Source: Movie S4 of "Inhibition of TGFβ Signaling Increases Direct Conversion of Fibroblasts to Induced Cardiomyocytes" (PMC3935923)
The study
The authors use lentiviruses to give mouse fibroblasts five doxycycline-inducible heart transcription factors (Hand2, Nkx2.5, Gata4, Mef2C, Tbx5; "HNGMT"), and test whether small molecules, including the TGFβ inhibitor SB431542, alter conversion to induced cardiomyocytes.

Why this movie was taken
It follows up adult mouse cardiac fibroblasts kept in culture long after the factors were switched on, about day 34 post-induction. Cells in these experiments carry the calcium sensor GCaMP driven by the cardiac Troponin T promoter (brighter when calcium rises, in cells using that promoter). It is a single greyscale field: the first frame is fluorescence and the last is transmitted light, apparently of the same field. The fluorescence is probably GCaMP, but the channel is not labelled. The caption does not say whether this culture received SB431542 or vehicle. Frame interval, magnification and scale are not given.

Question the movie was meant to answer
At this late time in culture, what calcium activity or movement, if any, do the cells show, and where in the field?

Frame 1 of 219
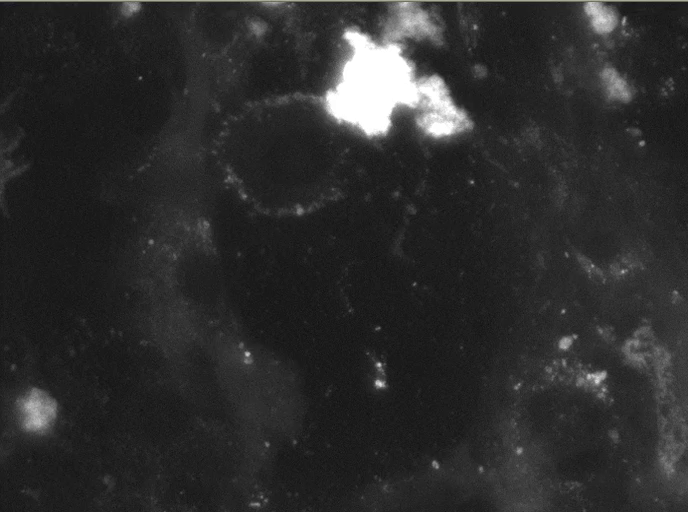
The culture is a long-lived layer of adult mouse cardiac fibroblasts pushed toward a heart muscle fate by Hand2, Nkx2.5, Gata4, Mef2C and Tbx5, about 34 days after induction. Cells that have switched on the cardiac Troponin T promoter should make GCaMP, so the reporter marks a step toward the muscle programme and, in the same cells, tracks calcium. In working cardiomyocytes, depolarization opens L-type calcium channels, ryanodine receptors release more calcium from the sarcoplasmic reticulum, myofilaments shorten, and SERCA and the sodium-calcium exchanger clear the calcium. The movie asks whether any cells here still run such cycles, and whether they move.

At this moment signal is very uneven. Broad, spread cells glow only faintly, consistent with low reporter or low resting calcium, while an irregular clump saturates the camera beside a dimmer, lobed mass. The clump could be strongly expressing cells, calcium-overloaded or dying cells, or autofluorescent debris. Scattered granules, some lining a dark oval, are probably vesicles or lysosomal, lipofuscin-like material, common in old cultures, rather than calcium signals. One frame cannot separate reporter amount from calcium level; only repeated rise and fall within a cell would show active cycling.

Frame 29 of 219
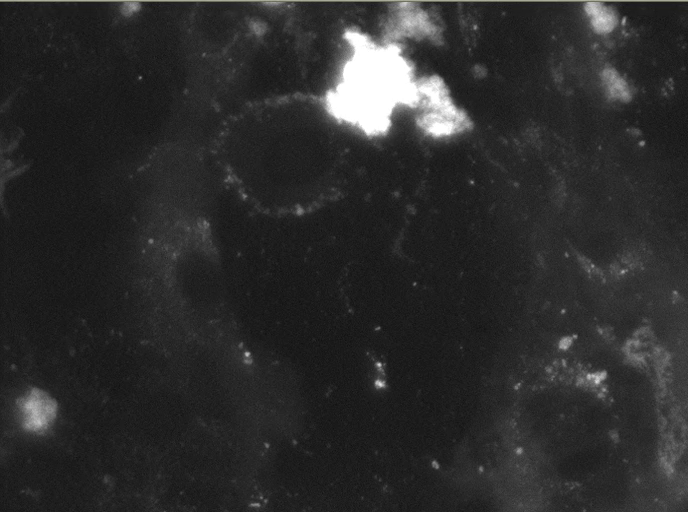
The long, dim cell left of the central dark area fires repeated, fast calcium transients. Its narrow upper arm, its middle and its lower lobe all brighten together within one or two frames, around frames 9, 17 and 25, so the lobe belongs to the same cell and beats about every 8 frames. Granules and neighbouring cells hold steady, so this is neither lamp flicker nor focus. A near-simultaneous rise along so long a cell suggests an action potential opening L-type channels, as whole-cell transients require in stem-cell-derived cardiomyocytes (PMC3069979), more than a creeping IP3 wave.

The zone beside its dark, probably nuclear oval does not follow every beat: it flares at frames 10 and 27, one or two frames after the rest begins, and stays silent at 17. Such 2:1 release resembles subcellular calcium alternans, perhaps because stores or ryanodine receptors there recover too slowly. A patch of another cell, below the central area, fades over frames 1 to 10, the probable tail of a separate calcium event. No shortening can be judged in such dim cells.

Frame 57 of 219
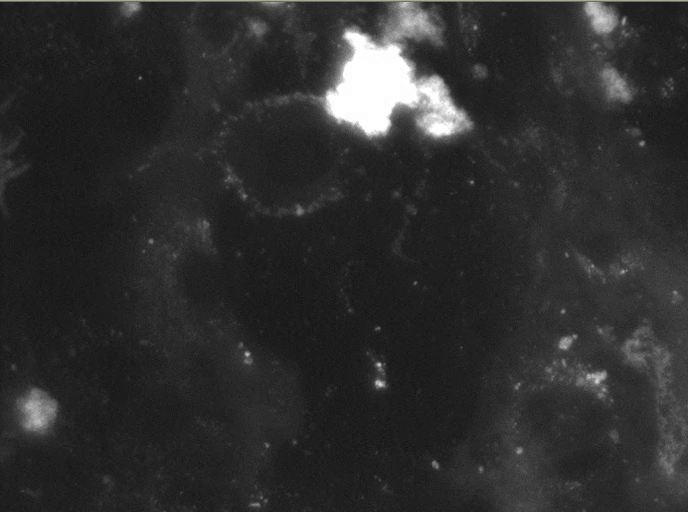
A second cell, across the dark central area from the first, fires a calcium wave that travels through its cytoplasm. Signal rises first beside its large, round, probably nuclear area, close to the field edge (frames 31 to 32), passes the nucleus by frame 34, reaches the granule cap by frames 36 to 38 and the tapered end by frames 39 to 40. It fades in the same order and is largely gone by about frame 54. A faint patch beyond the taper also rises at frames 40 to 42, so the wave may enter a thin extension or a neighbour. This front suggests regenerative release, each store site triggering the next, through ryanodine or IP3 receptors; the decline implies clearance, probably by SERCA and membrane exporters.

The first cell keeps its own quick rhythm, with whole-cell rises at frames 35, 42 and 50; its zone beside the nucleus joins only the middle one, again every second beat. One cell thus seems triggered along its length at once while the other spreads calcium slowly, and they share no pacing. Granules show no obvious movement during the wave.

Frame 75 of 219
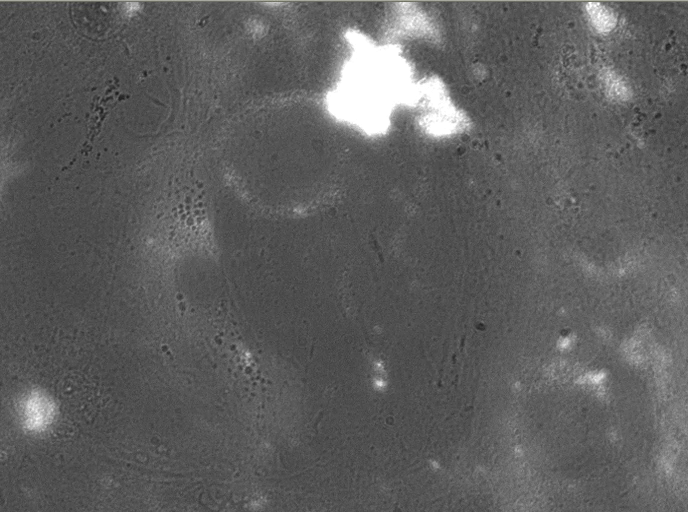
The first cell keeps beating: calcium rises along its length at frames 58, 65 to 67 and 72. The zone beside its dark, probably nuclear oval barely responds to the first two and flares strongly at frame 73, still raised but fading by frame 75. It has thus skipped more than one beat, so strict 2:1 alternation has loosened while the cell's rhythm holds. The brightening of the whole field is transmitted light being blended in, with a focus shift, so only a rise relative to neighbouring areas counts. The second cell shows no new wave.

Transmitted light now reveals anatomy. The beating cell carries a cluster of small round bodies beside that oval, probably lipid droplets or vacuoles. At frames 72 to 73 these and the texture around them shift very slightly and settle by frame 75, while neighbouring cells do not, which fits a weak twitch coupled to calcium. Faint fibres cross the dark centre, probably stress fibres or matrix of flat cells with little or no reporter. No ordered striations are evident.

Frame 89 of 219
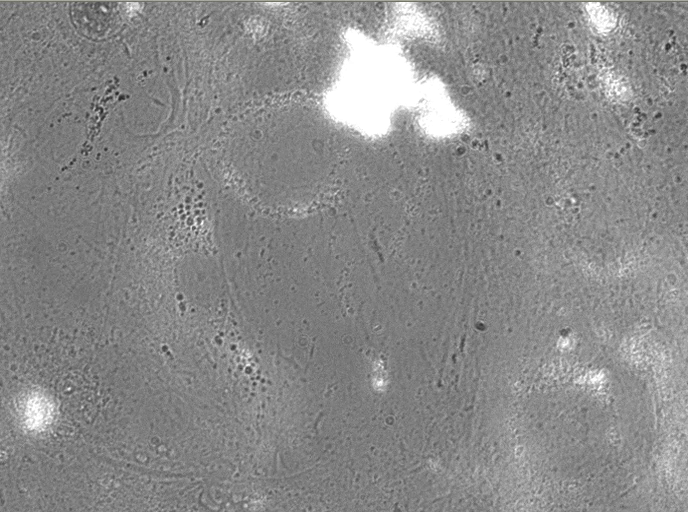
The first cell beats twice more while its large release beside the nucleus drains away. Calcium rises weakly in its lower part and lobe around frames 80 and 87, but the zone beside the small, probably nuclear oval does not flare with them and keeps falling from its frame 73 peak, consistent with reuptake by SERCA and export across the membrane. With each beat its two ends draw slightly toward the middle and then relax, by only about 1 to 2% of its nucleus's width. The central flat cell and the second cell do not move, so this is neither stage drift nor focus. Even beats without the perinuclear release thus reach some working contractile machinery. The second cell fires no clear wave.

The large oval beside the clump now looks like the nucleus of a very broad, flat cell: its interior is smooth with a few small round bodies, possibly nucleoli, and a dense collar of granules surrounds it. Perinuclear lysosomes or lipofuscin would fit an enlarged, ageing fibroblast, though only markers could show that. No striations appear.

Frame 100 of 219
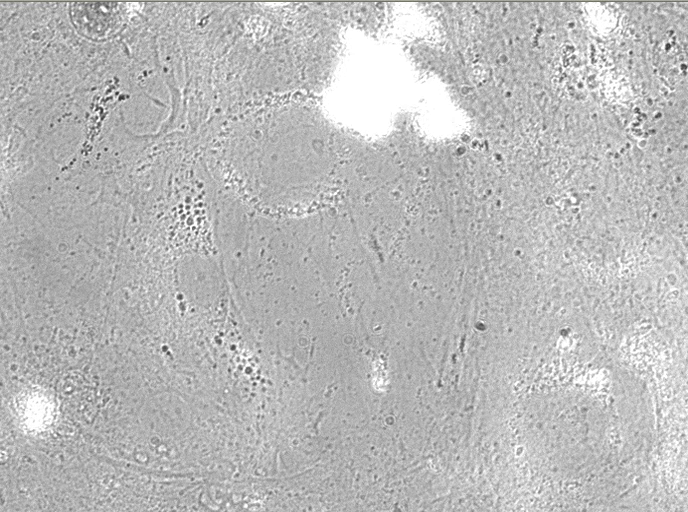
The first cell is in its weakest spell so far. One small calcium rise reaches its lower part and lobe around frames 94 to 96, with a slight tug just below its nucleus and at its lower end, and the zone beside the nucleus stays silent as it settles to rest. The timing fits its usual interval of 7 to 9 frames, so the pacemaking continues while release falters; added transmitted light also lowers contrast and makes the beat look smaller. A partly refilled store would give this pattern, though that is a guess.

The area around the second cell's large, probably nuclear oval looks brighter, but that whole side of the field brightens smoothly across several cells, so I would not call it a wave. Apart from the first cell, the culture is mechanically quiet: the granule collar around the large oval and the long fibres across the central area keep their positions. Those fibres fit actin stress fibres or matrix, typical of spread fibroblasts, and no striations appear.

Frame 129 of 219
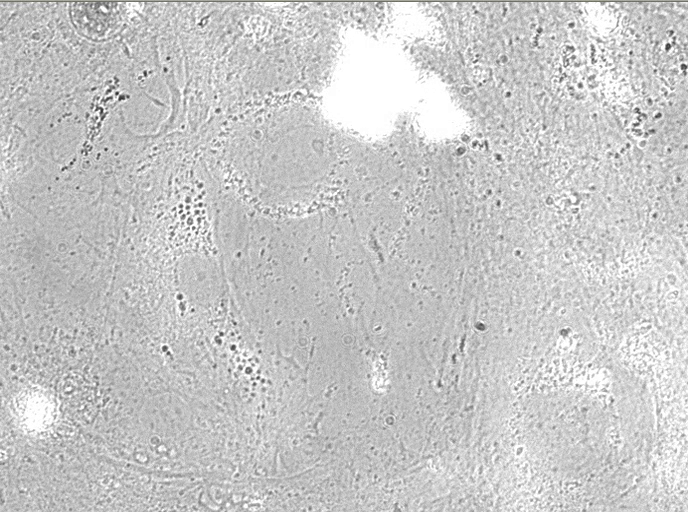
Two kinds of calcium activity run side by side. The second cell fires another wave along the same route as its first: signal rises beside and below the large, probably nuclear oval at frame 104, passes the granule cap by frame 109, reaches the tapered end by frame 111, and fades from the starting side first, close to baseline by frames 119 to 124. Repeating the path about 70 frames later suggests a favoured initiation site, with the gap reflecting store refilling and receptor recovery. A patch beyond the taper again brightens, so spread into a neighbour is possible. Its granules stay put, so this release drives no detectable contraction.

The first cell beats throughout, at frames 102, 109, 116 and 123 to 125. The first and last also flare beside its nucleus and bring the largest twitches, shifting the droplets about 2% of the nucleus's width as the ends draw together; the two weaker beats move them far less. Contraction thus scales with calcium, as expected when myofilaments respond to it. The beats ignore the second cell's wave.

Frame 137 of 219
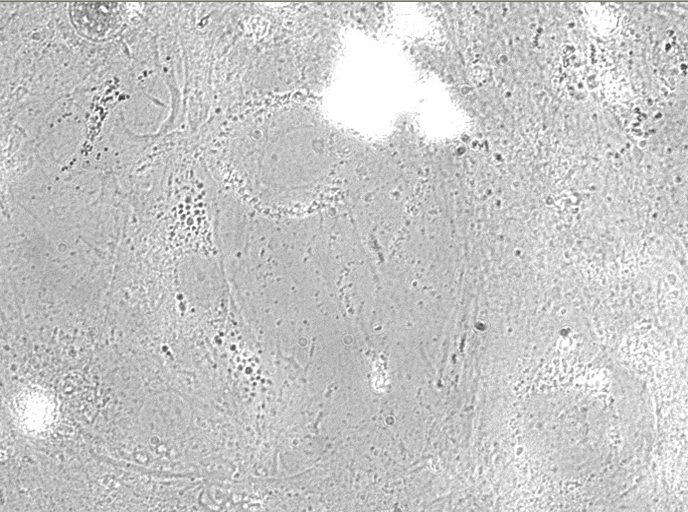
The first cell gives one weak beat at frame 131 on top of a fading large release. Its lower lobe brightens and its ends draw briefly toward the middle, then relax by about frame 133, while the cytoplasm beside the nucleus and around the droplets keeps dimming from its flare near frame 125. The zone beside the nucleus therefore skips this beat, and its slow fall fits SERCA reuptake and membrane export. The droplets beside the nucleus barely shift, whereas the region below it and the lower end move more, so the contraction is strongest where calcium rose.

The oval is smooth, with a faint inner spot that could be a nucleolus, which strengthens its reading as a nucleus. The raised signal ends near the fine edge bordering the central flat cell, which neither brightens nor moves, so the two are probably not excitably coupled, or that neighbour lacks reporter and myofilaments. The second cell shows no new wave, probably still recovering from its last release.

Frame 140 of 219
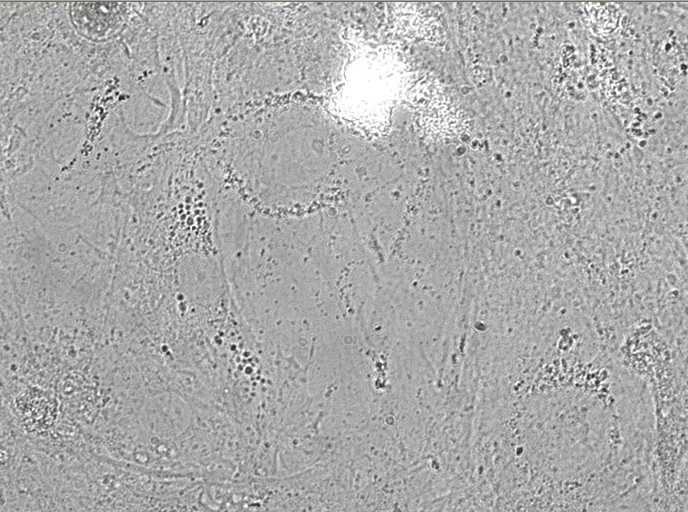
The first cell starts another beat at frame 138: calcium rises in its upper arm and lower part, and its ends draw together with one of the larger shifts so far below the nucleus. Its decline cannot be followed, because fluorescence drops abruptly across the whole field by frame 140, including in the saturated clump and static granules. The excitation was probably cut; cells emptying their calcium together would not dim these too. At frame 140 the cell is still partly shortened and relaxing.

The loss does sort the cells' contents. The granules capping the second cell's nucleus and those collaring the large oval glowed until now, but appear as dark, refractile bodies once fluorescence falls. Steady emission from dense perinuclear granules fits lipofuscin-loaded lysosomes, typical of old cultures, although reporter trapped in lysosomes could look similar. The first cell's round droplets were dark before and stay dark, which favours lipid droplets or vacuoles. The isolated bright spot away from the beating cells proves to be a rounded, granular mass, possibly a degenerating cell or debris. No striations are visible in the clearer view.

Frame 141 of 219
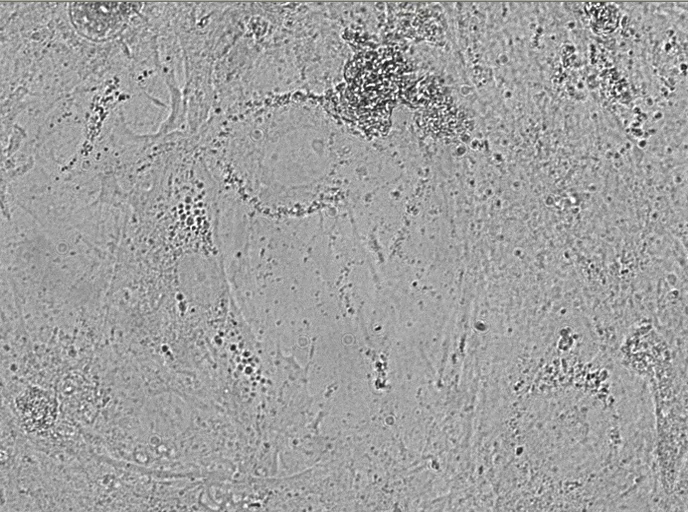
The saturated clump proves to be a body packed with dense, refractile granules. Its glow vanishes in a single frame while its structure stays in place, so this is the last of the excitation light going off, not calcium being cleared. At frame 140 some fluorescence still remained, enough to saturate the clump.

The mass runs into the granule collar around the large oval, and its granules look similar. It may therefore be an extreme store of the same material in that broad cell, or in a cell lying against it. Lipofuscin-loaded lysosomes would explain a steady, intense glow better than calcium overload, the possibility I raised at the start; trapped reporter or a degenerating cell remains possible. This weakens the case for brightness alone as a sign of cardiac conversion: the cells that cycled calcium were the dim ones.

Calcium can no longer be followed. The first cell completes its relaxation in this step, its contents slipping back to their resting places, so movement can still report its beats.

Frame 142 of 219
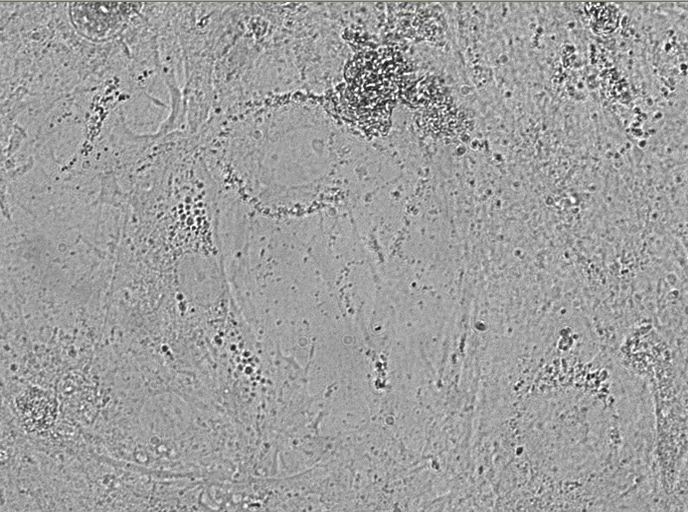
The cells are mechanically still across this single step. The granular mass, the collar around the large oval, the first cell's droplets and the fine granules scattered through the flat cells beside the mass all keep their positions and spacing. Only the faint texture between them varies, no more than camera noise would.

With the excitation off, calcium is invisible, so movement is the only sign of activity left. For the first cell this stillness is expected: it had just relaxed from the beat at frame 138, and its beats come about every 8 frames, so this is its resting phase. The second cell, whose waves moved nothing even when calcium could be seen, should look still whether it fires or not.

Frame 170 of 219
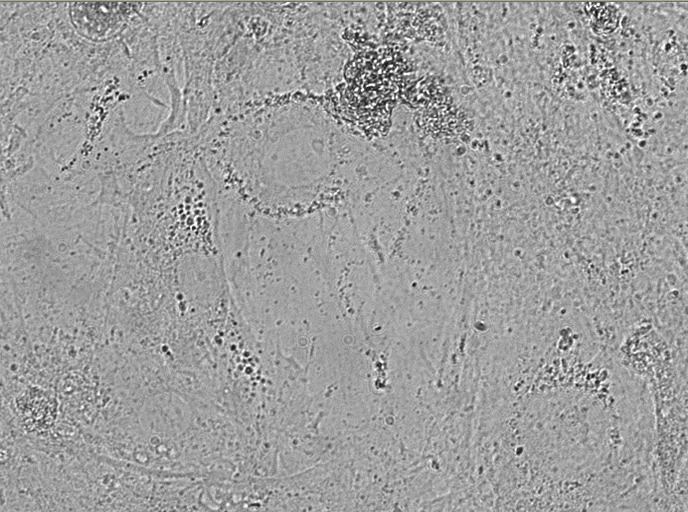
The first cell goes on beating in the dark. Its ends draw toward the middle at about frames 147, 155 to 159 and 167, relaxing fully between, and the second of these is the largest and longest, shifting the droplets and the region around the nucleus by 1 to 2% of the nucleus's width. That resembles the strong twitches that earlier came with calcium release beside the nucleus, so such a release probably occurred here unseen. The intervals, about 9 to 11 frames, are a little longer than before, though a changed frame rate could explain that.

The granules of its upper neighbour are tugged along during the strong twitch, so force passes between the cells, through adhesions or shared matrix. The collar around the large oval hardly moves, and the central flat cell and the second cell stay put.

The granules show no clear directed transport. Lysosomes usually shuttle along microtubules within seconds to minutes, so either little real time has passed or these granules are crowded and tethered, as lipofuscin-laden ones probably would be.

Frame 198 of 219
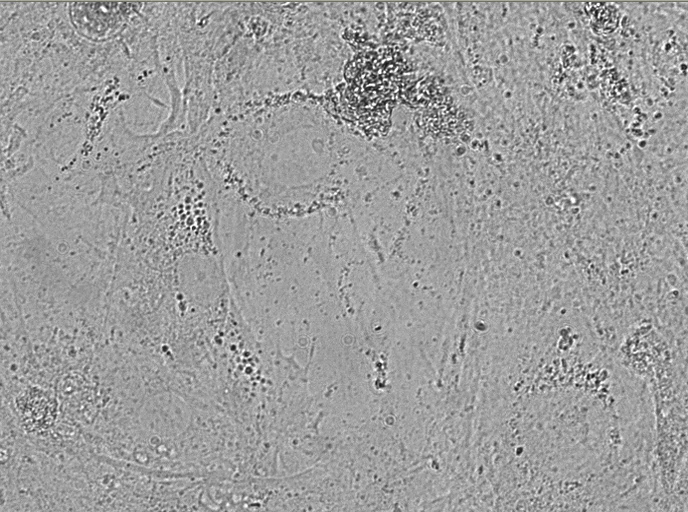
The first cell twitches three times, at about frames 176 to 178, 187 and 194. In the first, the region below the nucleus jerks one way and then reverses as the droplets above it are pulled, so the two ends of the cell do not shorten at quite the same moment. This fits a late release beside the nucleus following the main beat, as seen while calcium was visible. The next two are single, briefer shifts with little droplet movement. Between beats everything returns to place, the elastic recoil expected of a cell anchored at its ends.

The second cell's granule cap and nuclear outline hold still through the window when its next wave was due, around frame 175 if its roughly 70-frame gap repeated. Whether the wave fired is unknown, but its earlier wave moved nothing either. The contrast points to uneven conversion: one cell seems to couple calcium to working myofilaments, the other, at most, releases calcium without effective contraction.

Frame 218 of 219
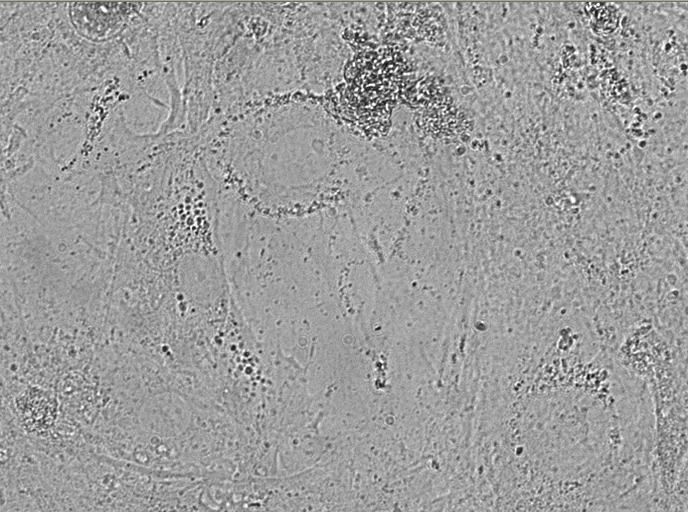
The first cell beats to the end, with a strong twitch at frames 202 to 203 and weaker ones at about 211 and 218. In the strong one its upper part moves down its long axis and its lower end moves up, so the cell truly shortens rather than being carried by a neighbour, by roughly 0.3 to 0.4% of the span between them. That is tiny, as expected of a flat cell held by firm adhesions with few myofibrils, and no striations can be made out. Its upper neighbour is tugged passively; the central flat cell and the second cell hold still, and nothing crawls.

Across the movie, the first cell behaves like a weakly contracting cardiomyocyte: regular whole-cell calcium transients, extra release beside the nucleus on some beats, and twitches whose strength follows it. The second shows slow travelling waves and no movement, which could reflect less complete conversion or a fibroblast-type IP3 oscillation. Sarcomere staining, and blocking L-type channels, ryanodine or IP3 receptors, could separate these.

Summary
About 34 days after induction, this layer of broad, flat cells held one cell that beat weakly and a second that fired slow calcium waves. The first cell, left of the central flat cell, raised calcium along its whole length within one or two frames, about every 7 to 8 frames from frame 9 to 138. The zone beside its nucleus joined only some beats, peaking at frames 10, 27, 43, 73, 102 and 125. Once transmitted light was added, from about frame 60, each clear beat came with a tiny twitch, largest when that zone released calcium. Excitation ended at frames 140–141, but twitches continued to frame 218, about every 9 frames. The second cell fired waves at frames 31–54 and 104–124 that crossed it in about 8 frames, past its nucleus into its tapered end, without moving its granules. The cells were out of step, so shared pacing is unlikely. A saturated clump proved to be a granule-packed mass, and steady glow there was not calcium activity. Conversion thus looks uneven: one cell couples calcium to contraction, the other does not detectably.

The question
Answered for this field. The first cell shows regular, near-simultaneous calcium transients and locked twitches; its upper part and lower end converge by roughly 0.3–0.4% of the span between them, easily missed by eye. It tugs its upper neighbour, while the central flat cell stays still. The second cell shows two travelling waves and no contraction, including at frames 104–124 when both could be seen. A patch below the central cell fades over frames 1–10, perhaps the tail of another event. The movie does not establish that the signal is GCaMP, that sarcomeres are present, or the true beat rate, since no frame interval is given. The treatment is not stated, so nothing here bears on SB431542.

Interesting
1. The first cell's lobe rises at every early beat, but the zone beside its nucleus answers at first only every second beat, later every second to fourth. This resembles subcellular calcium alternans, which in a myocyte model can arise from slow ryanodine receptor recovery or varying store load (PMC3563653). Confidence in the pattern is high, in the cause low. Pacing at different rates while measuring store content would test it.

2. The second cell's two waves took the same route about 70 frames apart and moved nothing. Incomplete conversion, with release but no myofilaments, or an IP3 oscillation could explain this. Confidence in the contrast between the cells is high; two events cannot establish a rhythm. Ryanodine and IP3 receptor blockers, then sarcomere staining of the same cells, would separate them.

3. Dense granules in the clump and around nuclei glowed steadily, then appeared refractile without excitation. They could be lipofuscin-loaded lysosomes, which would mislead brightness-based scoring of conversion; the active cells were dim. Confidence is moderate; trapped reporter is possible. Emission spectra, reporter-free controls, and LAMP1 and anti-GFP staining would distinguish them.

